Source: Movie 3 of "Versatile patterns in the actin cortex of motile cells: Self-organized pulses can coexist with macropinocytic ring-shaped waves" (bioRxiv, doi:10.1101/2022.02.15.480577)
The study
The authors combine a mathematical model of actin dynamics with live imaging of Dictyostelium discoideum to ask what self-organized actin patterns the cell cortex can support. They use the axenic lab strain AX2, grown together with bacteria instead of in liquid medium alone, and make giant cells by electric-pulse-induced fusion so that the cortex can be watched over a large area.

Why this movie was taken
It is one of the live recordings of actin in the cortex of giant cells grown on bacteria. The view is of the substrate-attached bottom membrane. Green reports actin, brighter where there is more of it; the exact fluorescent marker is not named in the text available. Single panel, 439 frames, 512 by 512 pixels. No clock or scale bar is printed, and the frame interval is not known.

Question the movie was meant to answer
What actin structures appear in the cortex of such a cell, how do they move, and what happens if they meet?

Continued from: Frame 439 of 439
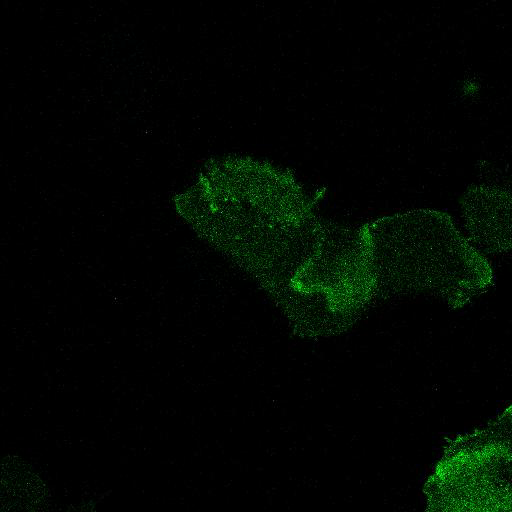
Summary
The cortex behaves as an excitable sheet. Known Dictyostelium circuitry (Ras, PI3K, Rac, Arp2/3) probably drives local actin assembly, with delayed shutdown. It began mostly quiescent; two narrow fronts then met head-on and annihilated at frames 26–29. Two patches grew into domains (frame 56) whose centres cleared, leaving broad bands around membrane with less actin than quiescent cortex. The cell then repeated a cycle: bands advanced, narrow recovery fronts swept the cleared pockets behind them, and dim, even cortex returned and fired again, from new patches, from surviving pieces of band or from band ends curling into it (frames 139, 216, 287). By frame 331 one band encircled a rounded, spread cell with two recovery arcs inside; by about frame 364 that pocket had closed. Firing resumed from the lower border, and after frame 423 the low-actin cortex there retracted. At frame 439 the cell is elongated, with one compact active domain between largely recovered regions and an actin-filled upper lobe. Borders generally spread where bands arrived and withdrew where cortex stayed quiescent.

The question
The movie answers most of this. It shows patches, expanding ring-like domains, broad bands that often have dense leading and trailing edges, and narrow, often broken segments (frames 197, 257, 331). Bands travel outward into quiescent cortex; narrow segments usually move inward across the cleared pockets and sometimes reverse. Narrow fronts are faster: roughly 3–6 pixels per frame, against about 2 for broad band edges (frames 44–60, 144–166, 372–414). Without a scale or frame interval, only that ratio is usable. Two narrow fronts that meet head-on vanish together without passing through (26–29), and later recovery fronts shrink to puncta and disappear as they converge (298–308, 433–437). When broad bands meet, actin fills the contact, then the junction clears and one outer band remains: frames 74–85, 169–181, 271–287, 295–308 and 379–403. This fits annihilation at the contact with the free flanks continuing, or fusion of two signalling patches whose shared border disappears; actin alone cannot separate these.

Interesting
First, actin-poor and quiescent membrane meet without an actin wall (frames 257, 271), and puncta later line such an edge (282–287). Actin may decorate a boundary set by lipids or Ras. I am moderately confident: weak actin could be missed, but in other Dictyostelium work PIP3 patches kept sharp edges when latrunculin removed visible cortical actin (PMC5154761). Imaging actin with PIP3 and PTEN reporters in these giant cells would show whether the pocket is still PIP3-rich or already spent, and latrunculin whether its boundary persists.

Second, recovery arcs can turn back into dim cortex (189–197, 418–439), the second time after the faster arc caught the band's rear, building a compact domain. Regained excitability behind a recovery front is likely but unproven. Triggering Ras or PI3K with light at set delays after an arc passes would measure recovery time.

Third, low-actin cortex often retracts while active borders spread (287–303, 423–437). Wave position may therefore decide where the cell protrudes and contracts. The association is repeated, but a myosin II cause is a guess; failed adhesion is an alternative. Imaging myosin II and adhesion sites, and testing myosin II-null giant cells, would separate them.

